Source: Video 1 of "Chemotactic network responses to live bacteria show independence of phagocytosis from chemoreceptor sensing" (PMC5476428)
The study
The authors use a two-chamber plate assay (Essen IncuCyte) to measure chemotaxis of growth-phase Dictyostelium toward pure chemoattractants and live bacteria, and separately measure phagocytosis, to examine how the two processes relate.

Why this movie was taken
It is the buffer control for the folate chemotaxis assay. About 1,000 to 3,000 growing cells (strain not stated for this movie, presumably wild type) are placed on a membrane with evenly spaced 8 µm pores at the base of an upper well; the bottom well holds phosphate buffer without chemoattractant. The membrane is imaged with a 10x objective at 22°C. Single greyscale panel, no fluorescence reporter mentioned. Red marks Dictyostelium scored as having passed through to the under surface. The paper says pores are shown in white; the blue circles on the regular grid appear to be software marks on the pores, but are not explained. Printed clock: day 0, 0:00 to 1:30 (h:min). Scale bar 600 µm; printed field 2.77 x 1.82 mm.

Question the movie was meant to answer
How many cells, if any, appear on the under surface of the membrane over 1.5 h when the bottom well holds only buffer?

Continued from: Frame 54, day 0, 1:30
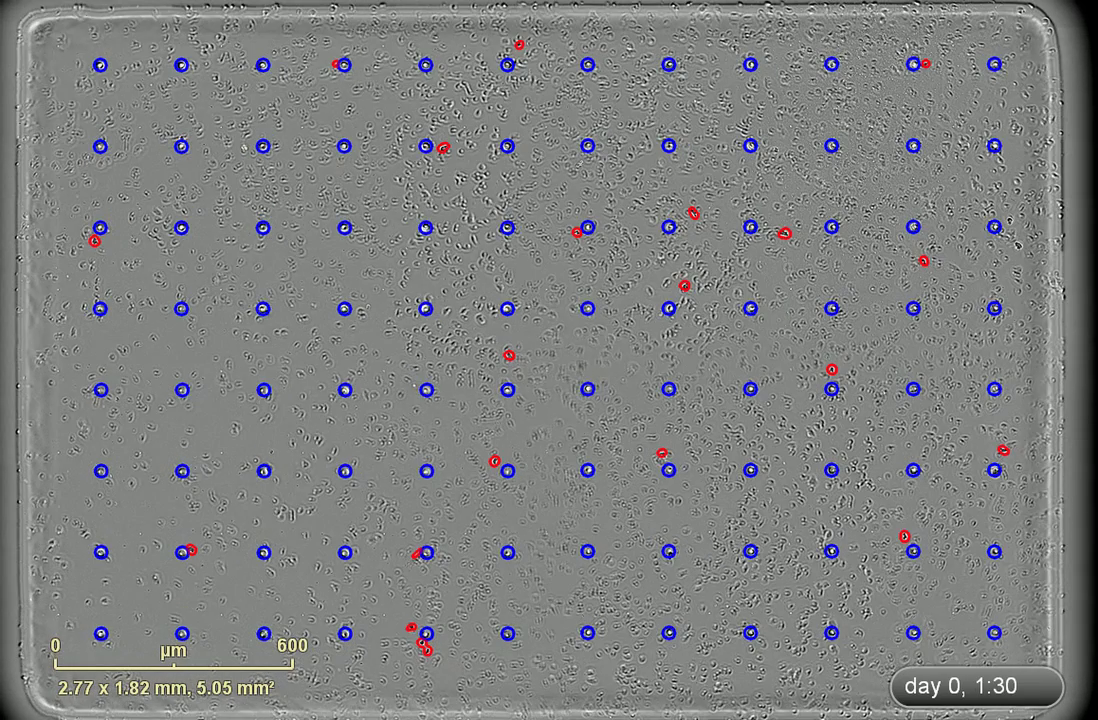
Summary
Growing Dictyostelium crawl by actin-driven pseudopods, and reaching the under surface requires squeezing through an 8 µm pore. Without a folate gradient to bias pseudopods, passage should depend on random encounters. Cells on the upper face more than doubled, from about 220 to nearly 490 per mm², mostly by 0:30 and levelling off after about 0:50, probably through settling. They kept changing position and shape without gathering at pores.

The software drew four marks at 0:00, five at 0:10, two at 0:20 and none at 0:30. These early calls were probably not crossings: one was a fixed speck, and most others stayed on pore rims. The score was four or five from 0:40 to 1:10, then 18 at 1:20 and 21 at 1:30. One crisp cell near the right wall can be followed plausibly from 0:40 to 1:30 at about 4 to 6 µm/min, although it was unscored at 1:00. About 13 of the 1:20 marks had nearby counterparts ten minutes later, displaced in mixed directions. A small, unguided leak is the simplest reading, with its timing blurred by missed and false detections.

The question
About 20 cells, 21 by the marks, are scored on the under surface at 1:30, roughly one percent of the visible population. The 0:30 frame (none), 0:50 and 1:10 (five each) and 1:30 (21) show that crossing into buffer is rare but not absent. The exact number is uncertain: at least two crisp cells beside the rightmost third-row pore are unscored at 1:30, while a mark or two on pore rims may be false. Marks count cells present, so they miss any that detached; the assay's authors report that cells eventually drop off the membrane (PMC5840232). In the companion movie with 500 nM folate, at a similar cell density, about 260 cells are scored at 1:30, so buffer gives roughly 8% of that, in line with the authors' later figure of generally under 10% (PMC5840232).

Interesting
1. Many cells lie beside pores unscored. At about 5 µm/min and this density, I estimate a few hundred pore encounters, against about 20 scored cells. Entry, rather than finding a pore, may therefore limit the leak. Hundreds of cells pass similar pores toward folate, so the openings are not a mechanical block; a gradient may persuade cells to enter. Moderate confidence, as upper-face speed was not measured. Test: track labelled cells at pores of several widths with and without folate, and compare myosin II mutants.

2. The fifth bottom-row pore probably had three cells from 1:10 to 1:30, more than any other. It may be easier to pass, or an earlier cell may ease the way for others. Low confidence: chance could explain it. Test: map crossings per pore over repeated runs and measure pore shape.

3. The score rises late, from five to 18 between 1:10 and 1:20, without a general change in focus. Some were earlier crossers that had been missed, but several pores showed no such cell at 1:10. A chance cluster of arrivals is possible. Alternatively, cells may be dispersing from secreted repellents; growing Dictyostelium are repelled by their own AprA (PMC5821085). Low confidence. Test: confocal stacks of labelled cells, varied cell density, and *aprA* mutants.

